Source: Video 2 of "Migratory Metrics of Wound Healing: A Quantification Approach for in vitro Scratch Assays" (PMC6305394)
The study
The authors combine the scratch assay with live imaging of cultured cells, mainly human high-grade serous ovarian cancer lines. They track cells to measure displacement, velocity and number of nearest neighbours, and compare cell lines and media conditions.

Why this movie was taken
It is the serum-free recording of the OVCA420 line (label "OVCA420_SS"; SS means absence of serum), one of three lines filmed both with and without serum. A confluent monolayer was kept in serum-free medium for 24 h, scraped in a straight line with a 200 µL pipette tip, washed, and given serum-free medium with mitomycin C (10 µg/mL) to block cell division. The view is a single greyscale panel; no fluorescent marker is mentioned for this movie. The protocol uses a 10X objective at 37°C and 5% CO2, with an image every 30 min. The printed clock runs from 0 to about 16 h. Scale bar 500 µm.

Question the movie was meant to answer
How do OVCA420 cells behave around a scratch without serum, and do they move singly, together, or not at all?

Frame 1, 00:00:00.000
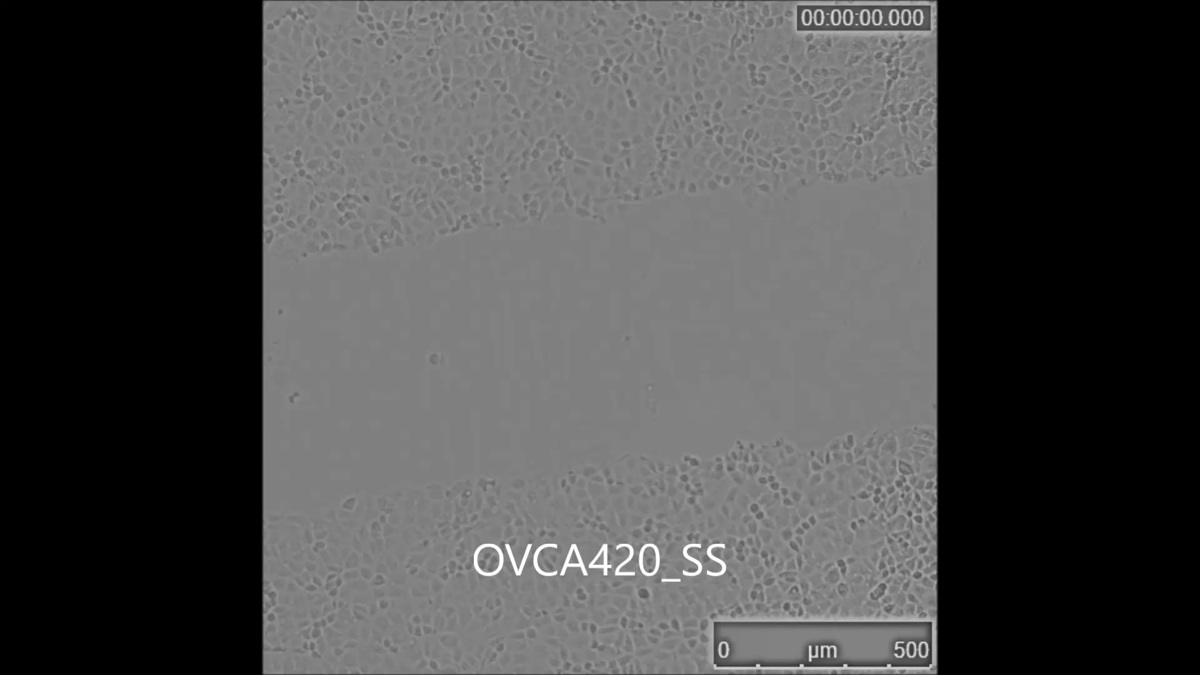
Two sheets of OVCA420 ovarian cancer cells face each other across a strip of bare substrate about 565 µm wide, where the pipette tip has torn their neighbours away. In epithelial sheets generally, cadherin junctions couple neighbours mechanically while integrins grip the substrate. Losing neighbours on one side usually lets margin cells activate Rac, extend actin lamellipodia into the space and pull on the followers behind them. Serum normally supplies growth factors and adhesion proteins that boost this response. After 24 h of starvation, the cells must rely on the release of confinement, damage signals and any factors they make themselves. Mitomycin C is meant to block division, so that closure reflects migration and spreading; whether it does so here has to be checked. The test is whether the cells advance together, break away singly or stay put.

At time zero the cells are still confluent and packed as polygons. Many small, compact, darker cells sit singly or in short chains among flatter ones, probably crowded or partly rounded, though unlabelled optics cannot tell stress from crowding. The margins are slightly ragged, with some tapered or rounded cells probably damaged by the scrape, and no broad lamellipodia are evident at this magnification. Only a few isolated bodies lie in the gap, probably debris and dislodged cells, one of them a touching pair of rounded cells. Migration has not visibly begun.

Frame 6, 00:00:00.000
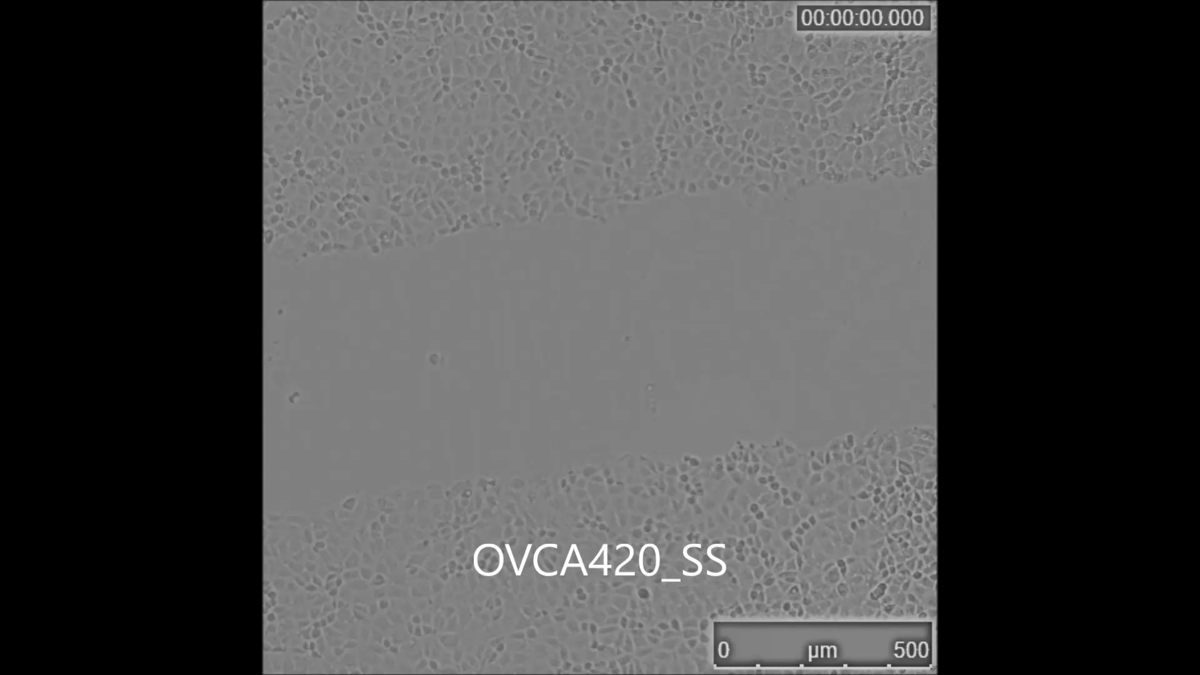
The cells have had no time to act: the clock still reads zero, and every margin cell, compact dark cell and loose body in the gap sits exactly where it was, so this is the same recorded moment held on screen. The stillness therefore says nothing about whether starved OVCA420 cells can migrate, and should not be read as a lag or a failure to respond. The state just after wounding remains the baseline, with two cohesive sheets, ragged edges and a bare gap against which any later advance, detachment of single cells or retraction can be judged.

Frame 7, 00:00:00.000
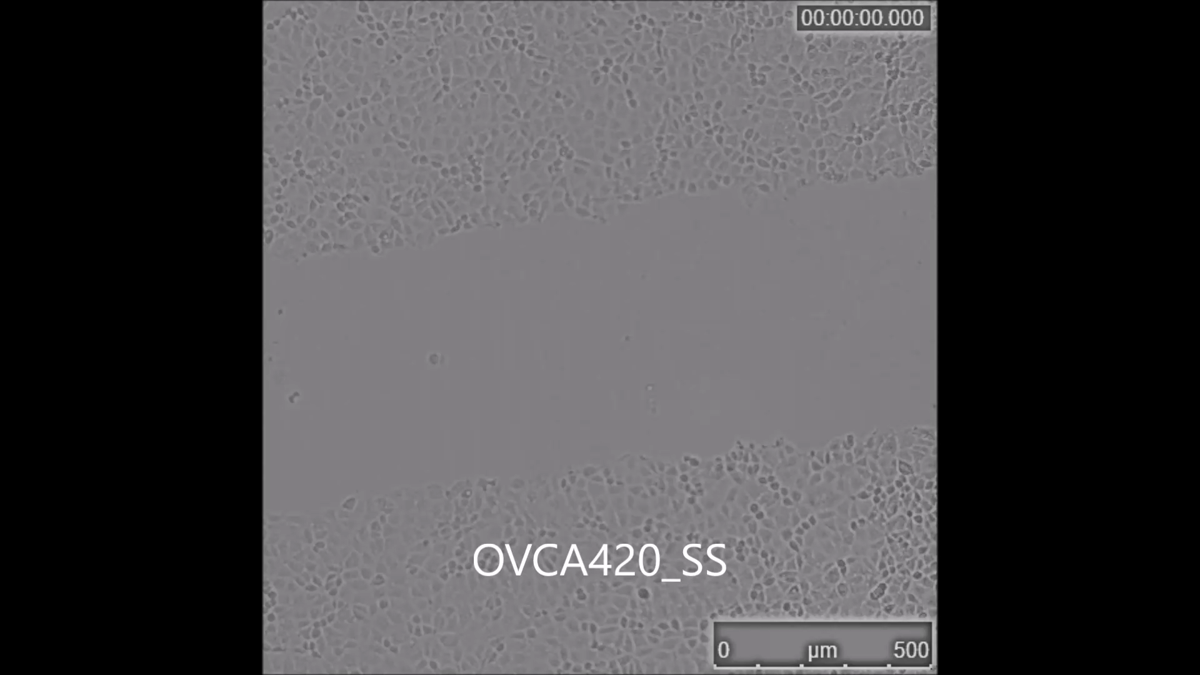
The OVCA420 cells have still not had any time to respond: the clock remains at zero, and the same margin cells, compact dark cells and loose bodies in the gap keep their shapes and positions. The slight overall change in grey tone and the faint texture in the bare strip come from video encoding, not from cells spreading or matrix being laid down. Neither sheet has advanced, retracted or shed a cell, so this frame adds no evidence about whether starved cells move together, singly or not at all. The baseline described earlier stands.

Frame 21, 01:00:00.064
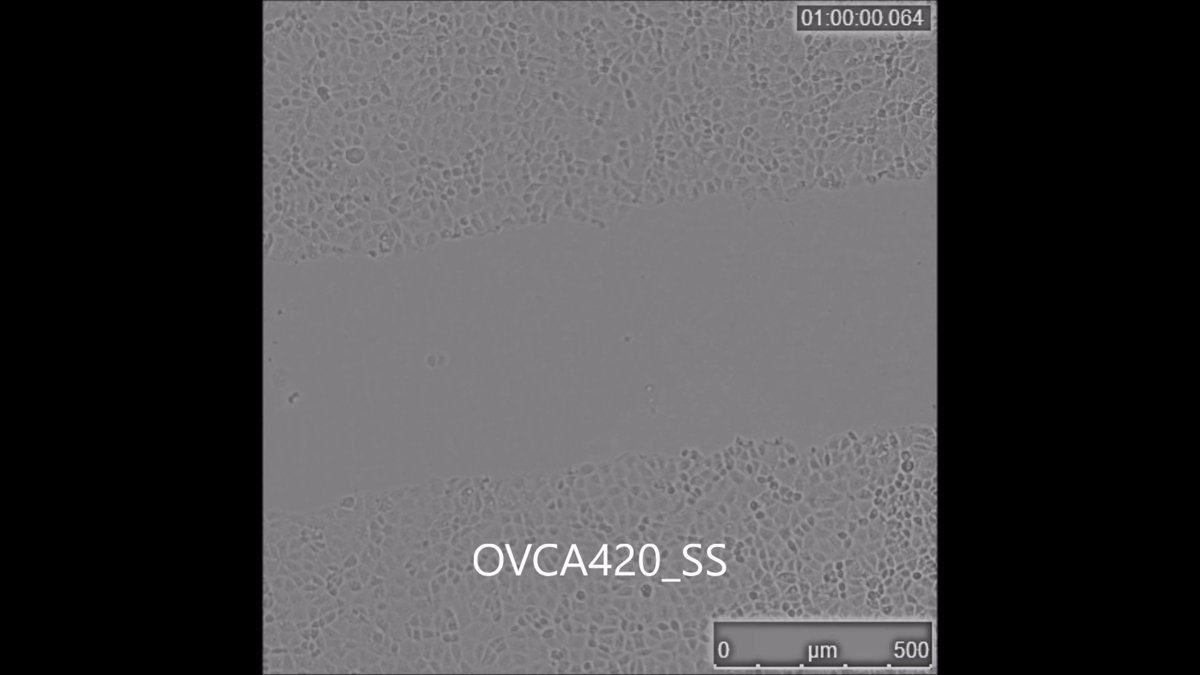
The starved OVCA420 cells begin to advance almost at once: both margins creep into the gap during the first hour, the upper by about 10 µm and the lower by about 7 µm, against loose bodies that stay fixed. That is less than a cell width and easy to miss, but the upper sheet's first row moves near 8 µm per hour while cells more than about 80 µm back hardly shift. So there is no long lag; margin cells probably flatten and reach forward without waiting for serum. The short tapered points over the bare substrate were already there at time zero, and no broad lamellipodia or single-cell escapes are visible.

Some cells round up as if for mitosis, despite the mitomycin C. Deep in the upper sheet one is round at 00:30 and a touching pair at 01:00. A very large, flat cell in the same sheet draws itself into a big rounded body by 01:00, where its spread outline lay half an hour before. Behind the lower margin an oval cell rounds up by 00:30 and stays round, with a second round body beside it at 01:00; it may be entering mitosis, detaching or dying. Most chains of compact cells keep their places, so neighbours are barely exchanging.

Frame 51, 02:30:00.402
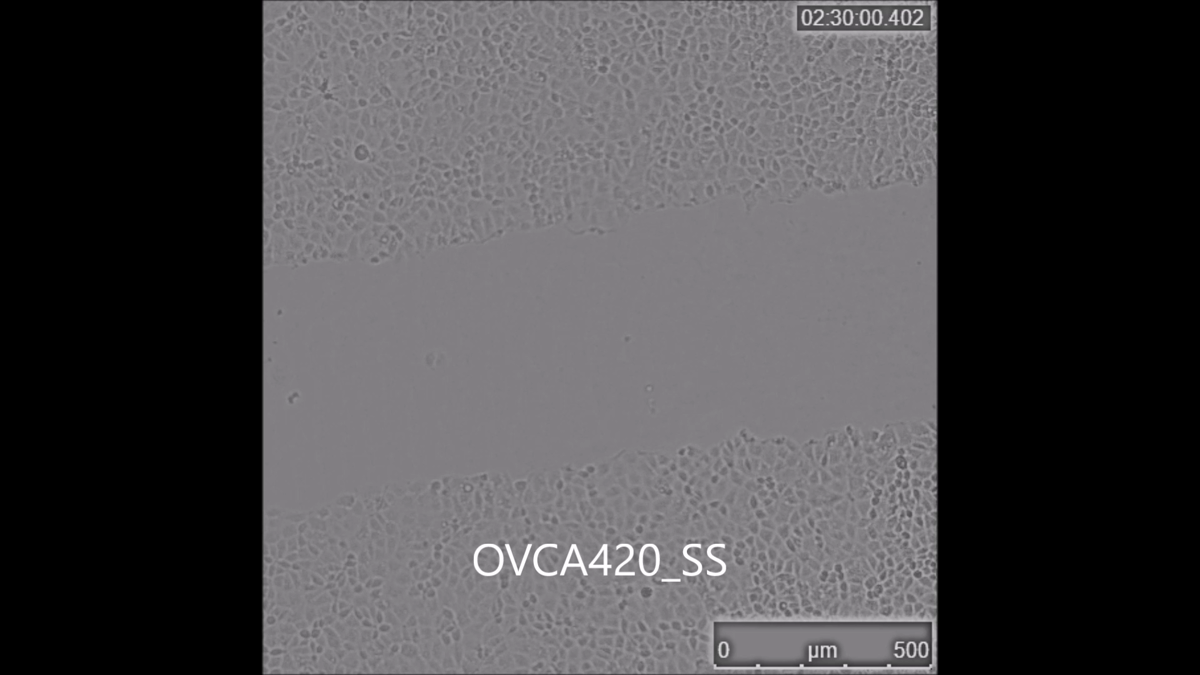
The OVCA420 sheets keep moving forward, slowly and as connected edges. Measured against loose bodies that stay fixed in the gap, the upper margin gains about 12 µm in 90 minutes and the lower about 7 µm, close to the pace of the first hour, with some stretches gaining twice as much as others. At mid-length of the upper margin, the tapering cell tips have given way to a broader, flatter front with a thin rim, probably a lamella spreading over bare substrate. The lower margin pushes out small points, but its cells stay in contact with those behind, and none breaks away. Without serum, probably only some margin cells build enough traction to lead.

Deeper in the upper sheet, a compact dark body forms two round lobes at 02:00 and has thin processes radiating from it by 02:30. Neighbours may be closing around a dying, extruding cell. Some chains of compact cells look less distinct, suggesting flattening, although focus could contribute. Division has not stopped: far behind the lower margin a cell rounded at 02:00 is a touching pair at 02:30. The rounded cell nearer that margin looks two-lobed at 01:30 but single and oval again by 02:30, perhaps a failed division. The very large rounded cell in the upper sheet stays round, as a cell held in mitosis would.

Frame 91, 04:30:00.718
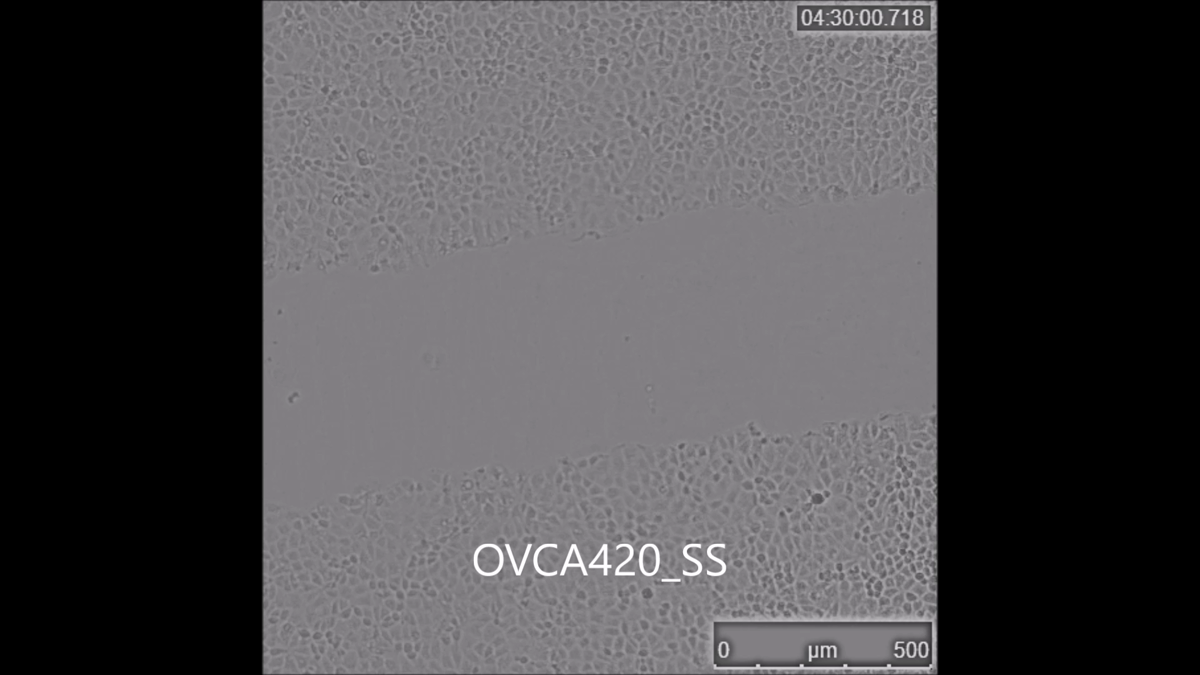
The OVCA420 sheets keep closing the gap steadily as cohesive fronts. Against loose bodies that stay put on the bare substrate, the upper margin gains about 16 µm and the lower about 13 µm over two hours, or 7–8 µm per hour, and all stretches take part. The lower margin's small peak advances with its neighbours, and no cell breaks away. Starved cells therefore can migrate, with cell–cell adhesion probably holding the front together while leading cells supply traction.

The sheets also keep making cells. The very large cell that had stayed rounded in the upper sheet for over two hours is cut in two by a bright line at 03:30, a late cleavage after a slow mitosis, and its products remain lumpy and rounded at 04:30. Several ordinary cells round up and become pairs within 30 minutes, one beside the lower margin at 03:00, so mitomycin C has not fully blocked division.

Behind the lower margin, a dark, lumpy body appears within 30 minutes, stays nearly in place while the edge advances, and becomes more compact with small projections. It could be a dying cell blebbing and being extruded, or a dead clump settling from the medium. The earlier radiating body in the upper sheet has lost its processes, which fits an extruding cell better than lasting spreading.

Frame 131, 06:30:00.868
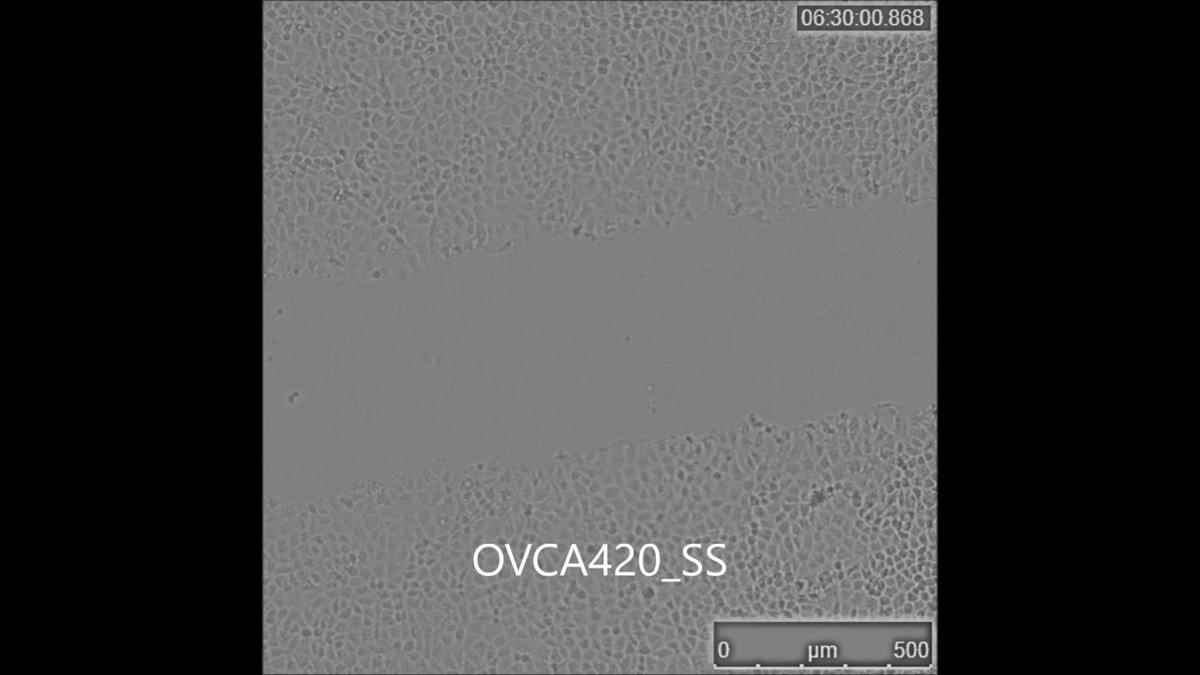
The OVCA420 sheets keep closing the gap as connected fronts, and the pull is now shared more evenly between the two edges. Each margin gains about 15 µm in two hours, matching the earlier pace. The mid-length part of the upper margin that first spread a lamella barely advances, about 4 µm, while its flanks move up by 10–17 µm. Leadership probably passes between cells, with junctions limiting how far any one group runs ahead. Near one end of the lower margin, a smooth, wide patch opens just behind the rim, probably a margin cell flattening to gain traction. No cell escapes into the gap.

The dark body behind that margin turns jagged, then loses its compact core and breaks into lobes, favouring apoptotic fragmentation, though a loosening clump remains possible. Beside it, compact cells form an arc around flatter ones, perhaps through uneven crowding and spreading. Cells go on dividing in both sheets: a fresh pair appears at 05:30 well behind the lower margin and another at 06:30 in the upper sheet. Even so, cells more than about 150 µm back hardly move forward, so the edge is probably pulled by its own cells more than pushed by crowding behind.

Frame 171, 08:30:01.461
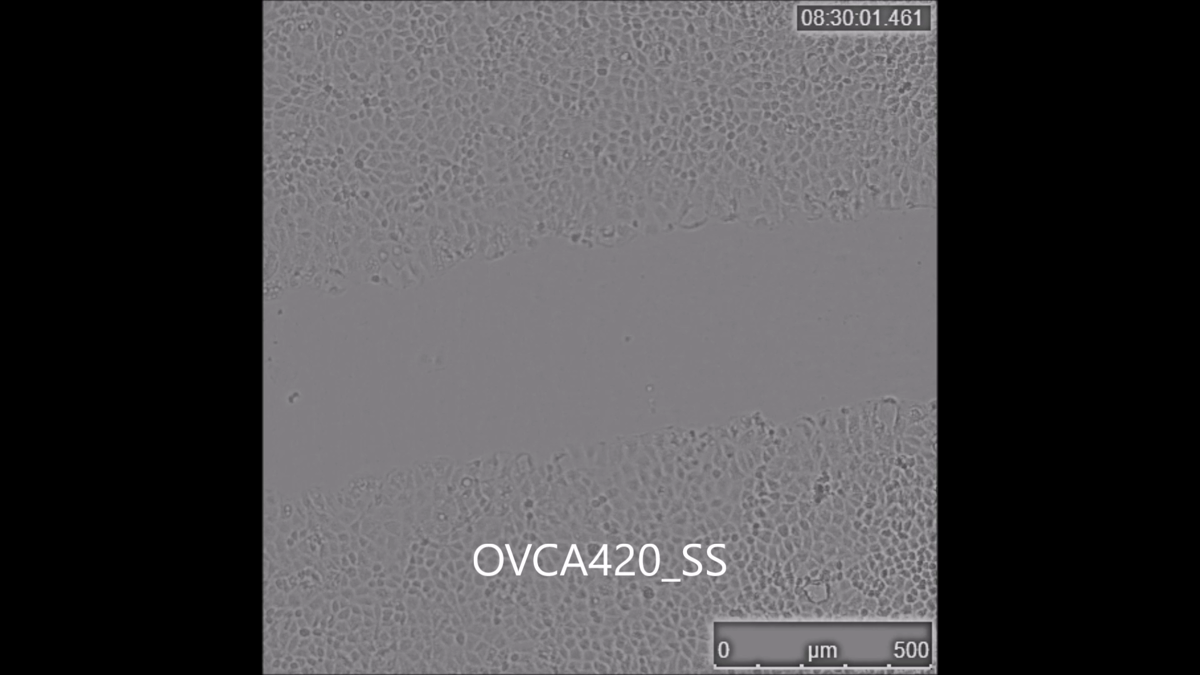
The OVCA420 sheets continue to close the gap as connected fronts, the upper margin gaining about 20 µm in two hours and the lower about 13 µm, with no escaping cells. The movement is carried by the first few cell rows: in the upper sheet it falls from about 5 µm per hour at the edge to 2 µm per hour around 100 µm back, and it is close to nil beyond 160 µm. The lower sheet shows the same decline at a slower pace, and the round cell much farther back barely moves. Cells behind the lower margin look stretched toward the gap, consistent with leading cells pulling followers through their junctions over a short range.

The dark cluster about 150–200 µm inside the lower sheet regroups as several round bodies, so its darkest part shifts toward the gap while the cells around it move only a few micrometres; it is more likely a group of compact or dying cells than one fragmenting apoptotic cell. The smooth patch behind the lower rim deepens into a long pocket by 07:30 and persists; it could be one greatly flattened cell or a small opening under tension. A cell about 50 µm behind the lower margin rounds up at 07:30 and is a pair by 08:00, another division. Deeper still, a granular patch becomes a smooth, sharply bordered polygon within 30 minutes, perhaps a hole left by detaching cells or a local blister.

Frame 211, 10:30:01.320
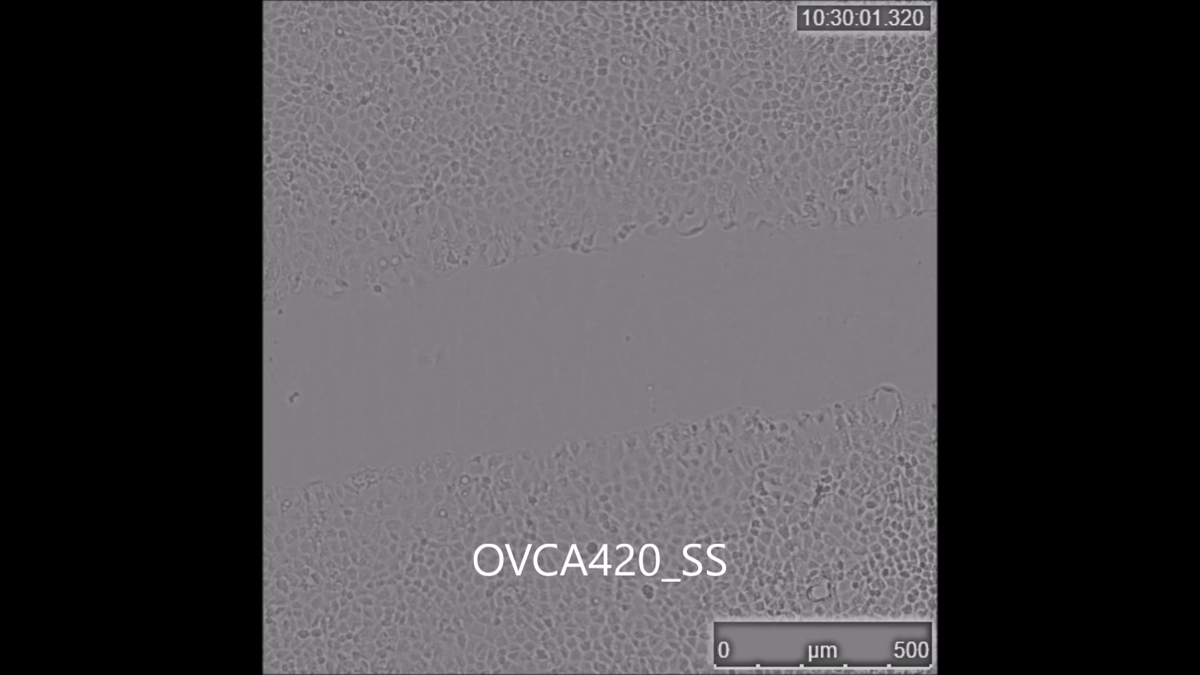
The OVCA420 sheets continue to advance as connected fronts, with each margin gaining about 14 µm in two hours and no cell escaping. The gap is now about 410 µm wide, so roughly a quarter has closed in 10.5 h. Behind the upper margin, more cells stretch toward the bare strip, consistent with traction passing through junctions. The transmission fades quickly with depth: the dark cluster inside the lower sheet barely advances, merely drawing out into an oblique streak, and the distant round cell remains in place. Division reaches the migrating edge itself, where an upper-margin cell rounds up at 10:00 and is a pair by 10:30.

The pocket behind the lower rim roughly doubles in width, mostly by 09:30, while its arched front pushes ahead of its neighbours. Its interior is as bright as the bare gap and shows no clear nucleus, but it keeps a faint texture, so an opening spanned by a thin bridge of cells is likely without excluding one very flat cell. A second dark arch with a clear space behind it forms on the upper rim from about 08:30–09:00. Tension along the edge probably shapes both. By contrast, the deeper polygon shrinks slightly after 09:00, perhaps as its neighbours crawl in or contract around it.

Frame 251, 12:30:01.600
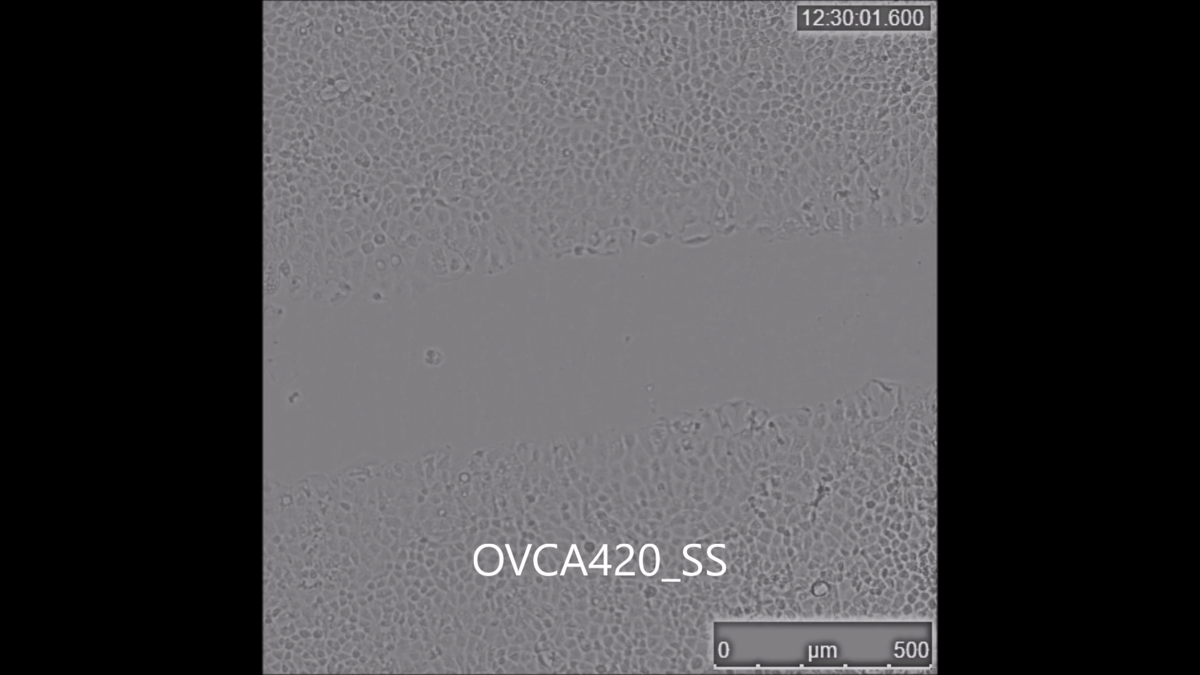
The OVCA420 sheets keep advancing as connected fronts at about the same modest pace, each margin gaining roughly 10–15 µm in two hours and leaving a gap near 385 µm. In the gap itself, more than 100 µm from either margin, a small island of two flat, faint cells has stayed attached to one spot since time zero. One of them rounds up at 11:30 and splits in two at 12:00; the other is rounded and two-lobed by 12:30. These are divisions, caught without crowding neighbours to confuse them, so mitomycin C is not holding these cells. The island has not travelled, so it is not a cell that migrated out singly. Within the lower sheet, other fresh pairs appear at 12:00.

The pocket behind the lower rim stops widening. Its arch straightens into an angular strand while stretched cells occupy one flank, consistent with a bridge pulled taut as neighbours begin filling the opening. The deeper polygon fluctuates but shrinks and becomes rounder and brighter inside, perhaps by crawling or actomyosin contraction around a hole, although a collapsing blister remains possible. Two similar bright-centred openings appear abruptly at 12:00 in the upper sheet, beside the long-standing dark body. The dark cluster draws into a thinner streak without advancing.

